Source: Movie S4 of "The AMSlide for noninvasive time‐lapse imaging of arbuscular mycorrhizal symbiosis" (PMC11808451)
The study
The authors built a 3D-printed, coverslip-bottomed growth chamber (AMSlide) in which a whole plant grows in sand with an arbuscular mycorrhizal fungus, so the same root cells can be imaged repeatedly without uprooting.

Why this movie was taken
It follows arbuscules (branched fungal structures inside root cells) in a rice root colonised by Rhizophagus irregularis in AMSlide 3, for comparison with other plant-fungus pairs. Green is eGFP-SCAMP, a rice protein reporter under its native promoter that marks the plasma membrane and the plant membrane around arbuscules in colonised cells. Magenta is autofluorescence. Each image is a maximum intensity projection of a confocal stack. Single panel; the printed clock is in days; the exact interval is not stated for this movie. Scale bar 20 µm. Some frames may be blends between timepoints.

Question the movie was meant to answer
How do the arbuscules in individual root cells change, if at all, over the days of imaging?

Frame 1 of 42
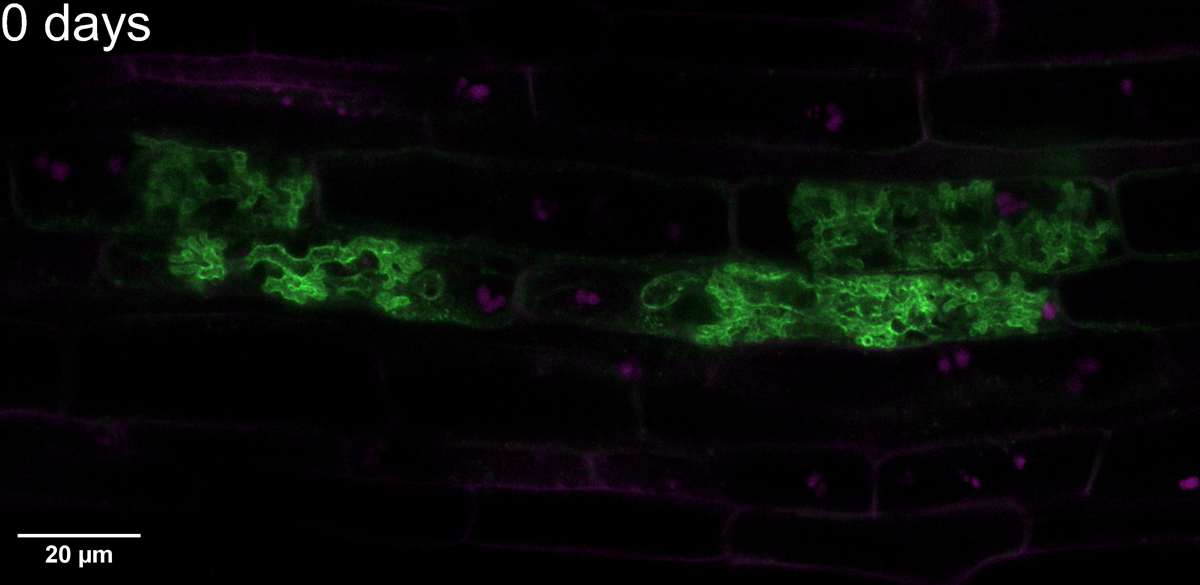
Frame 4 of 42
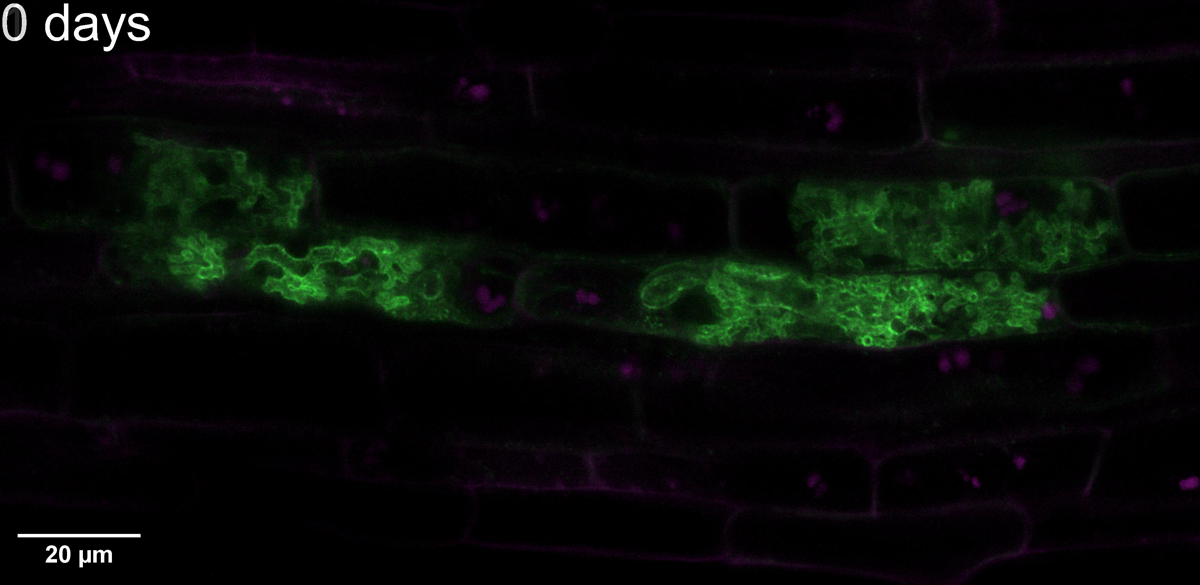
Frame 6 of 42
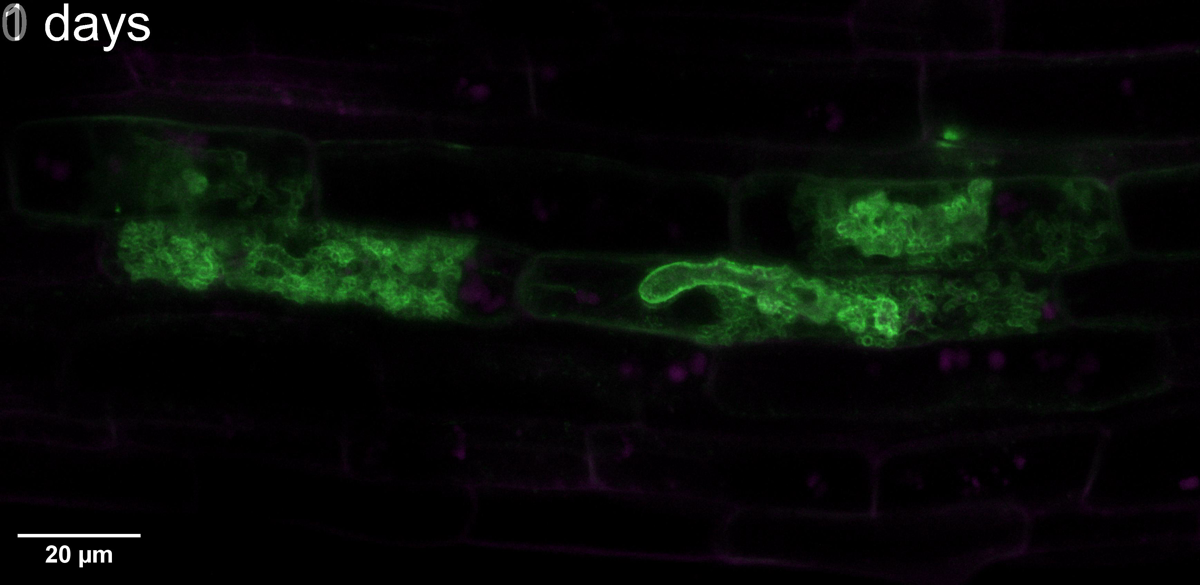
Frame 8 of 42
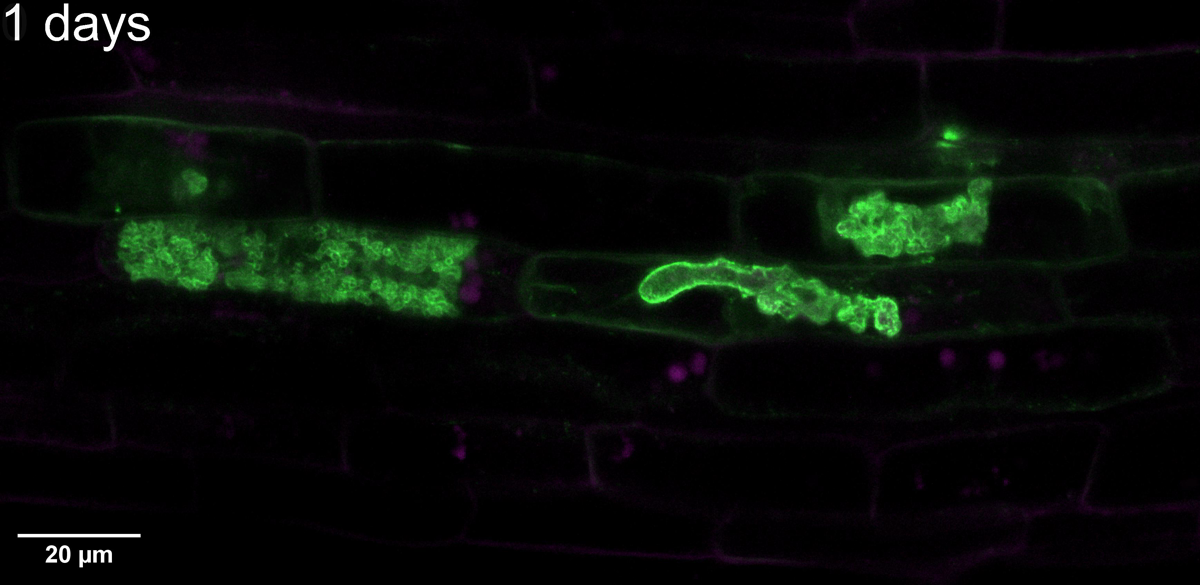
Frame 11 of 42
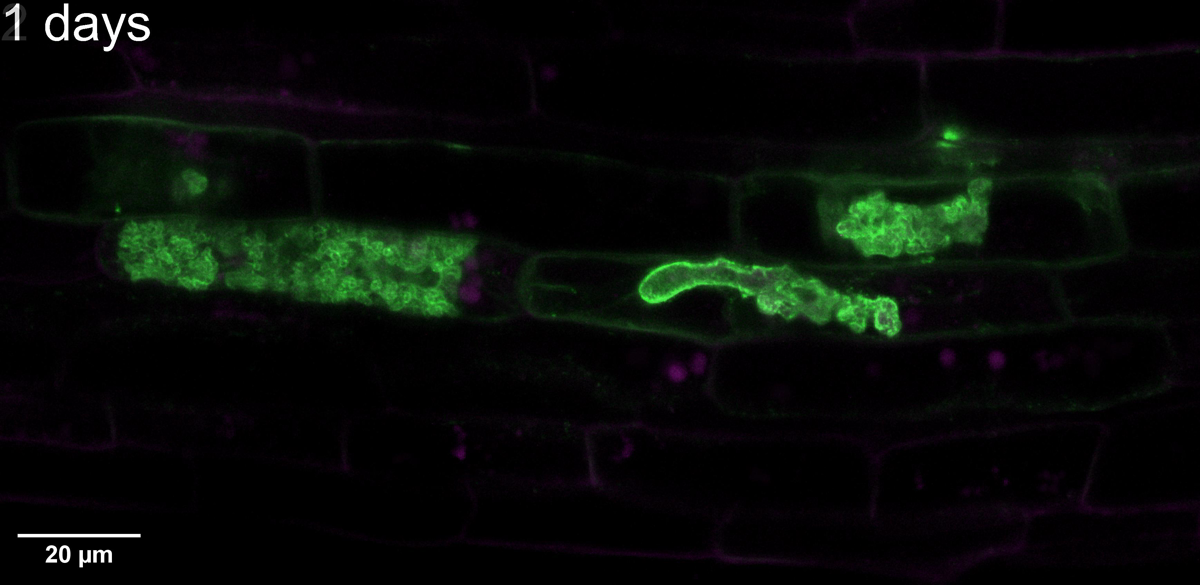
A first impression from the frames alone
Host surface SCAMP rises when that cell's own arbuscule collapses, with different later courses. Seen: outlines brighten by day 1 in the three cells that collapse first, but only by day 2 in the lower left cell. The upper right outline keeps rising to day 2, most strongly along its upper wall, while the upper left outline dims again. Known: plasma membrane labelling marks late collapse in this line. Inference: membrane protein lost from around the branches may be rerouted to the surface, or new SCAMP may be delivered; the later dimming in one cell would make the gain a transient phase. Focus and projection depth could affect the absolute brightness.

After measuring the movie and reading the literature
Host cell outline brightens after its arbuscule collapses
In four rice root cells followed for two days, a membrane protein that coats the internal fungus became more visible along some walls of its host cell around the time the fungal structure collapsed, which fits a pattern already published for this reporter line.

A plant protein, eGFP-SCAMP, coats the membrane that rice root cells build around the fungal arbuscule. The first reader proposed that each host cell's own surface gains this protein when its arbuscule collapses, with different later courses.

What cannot be tested comes first. There is no second membrane marker, no fixed-depth stack and no labelled protein to follow, so neither the cause nor the source of the protein can be decided. The movie holds three real images of four host cells in one root.

I measured wall stretches away from the arbuscules and compared them with five nearby control walls, repeating each with shifted positions. The clearest case is the lower left cell. Its arbuscule is still full at day 1 and neither of two walls exceeds controls (1.24 and 1.14 times day 0). After collapse both rise, 2.9 and 2.3 times over day 1. In the three cells said to collapse first, 5 of 9 walls rise more than any control by day 1, one of them marginally. All five are long walls; none of four end walls does. By day 2 the upper right cell's upper wall is 8.7 times its starting value, while no control exceeds 1.18.

Several results go against the claim. Two of five controls rise 1.63 times at day 1, two fall to 0.50 and 0.59, and wall autofluorescence falls at end walls, so the focal range changed. The upper left top wall has no day-0 baseline. The upper left dimming is seen on the lower wall only; its left end rises, and one control shows the same rise and fall. Puncta on some day-2 walls could be cytoplasm rather than membrane.

No movie opened gave a measurable repeat (0 of 5). Figure 3C shows outlines on collapsed cells by eye. Figure S5 could not be opened.

The source paper states that the reporter marks the plasma membrane of colonised cells but does not measure the outline in the text read. Its bleaching test finds no SCAMP recovery at collapsed arbuscules after four hours. That weakly disfavours new synthesis and does not show rerouting. A 2026 paper with the same reporter already lists additional plasma membrane signal at late collapse.

The movie thus fits a known stage marker. What remains is a same-cell daily comparison in four cells and an unproven hint, in one cell, that the gain is temporary. More cells, full stacks and an independent membrane marker would settle it.

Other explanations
1. Focus or projection shift. Very likely contributes to the size of day-1 changes and to the UL dimming; about 20% as the whole cause. For: controls swing from 0.50x to 1.63x at day 1, a control falls to 0.48x at day 2, end-wall autofluorescence drops. Against: LL 2 of 2 walls, UR top-right 8.7x by day 2 against a control maximum of 1.18x.

2. Cortical cytoplasm or puncta pressed to the wall as the vacuole re-expands, rather than plasma membrane. About 25%, may coexist with the best explanation. For: discrete puncta on LR and UL walls at day 2. Against: smooth continuous rims in UR and LL at day 2. Not separable at this resolution.

3. Unmasking of a dim outline when the arbuscule withdraws. About 10% as main cause. Against: measured segments lie in arbuscule-free stretches and brighten in absolute value.

4. Bleed-through or wall autofluorescence. Under 5% overall, though corrected magenta does rise on UR top-left.

5. Laser or display rescaling. Under 5%: controls do not move together; the protocol asks for identical settings.

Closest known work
PMC13282384 (Nat Commun 2026), opened in part. Same reporter, fungus and chamber. It defines late collapse as an autofluorescent mass surrounded by eGFP-SCAMP 'with additional eGFP-SCAMP present in the PM, transvacuolar strands and SCAMP spots'; early collapse has signal on trunk and clumped branches only. It also reports plasma membrane signal at trunk stage and in cells near arbusculated cells, so the signal is not unique to collapse. Same: plasma membrane signal at late collapse. Left as new here: only the same-cell daily comparison in 4 cells, the long-wall bias, and mixed dimming in 1 cell; none was found in the passages read. PT11 leaves the periarbuscular membrane by late collapse and its mRFP1 tag is seen in the vacuole, which concerns another protein.

PMC11808451 (source), opened: see above.
PMC3464683, opened for passages on senescence: no SCAMP outline gain found there.
Kobae and Fujiwara (ref. 49 of the source, the original reporter paper) did not come up in the searches and was not read.

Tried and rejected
Fixed straight wall lines were rejected because walls move between days. Automatic ridge tracing strayed on several walls. Hand-placed per-day segments were kept and repeated with position jitter. UL top was excluded: no day-0 baseline. LR left end is shared with LL and was not credited to LR alone. S2 was not measured: view and background shift. Rejected: that whole outlines of three cells brighten by day 1 (0 of 4 end walls do). Corrected from my first draft: control rises at day 1 are up to 1.63x, not 1.3-1.5x, and the dimming reading is weaker because a control does the same.

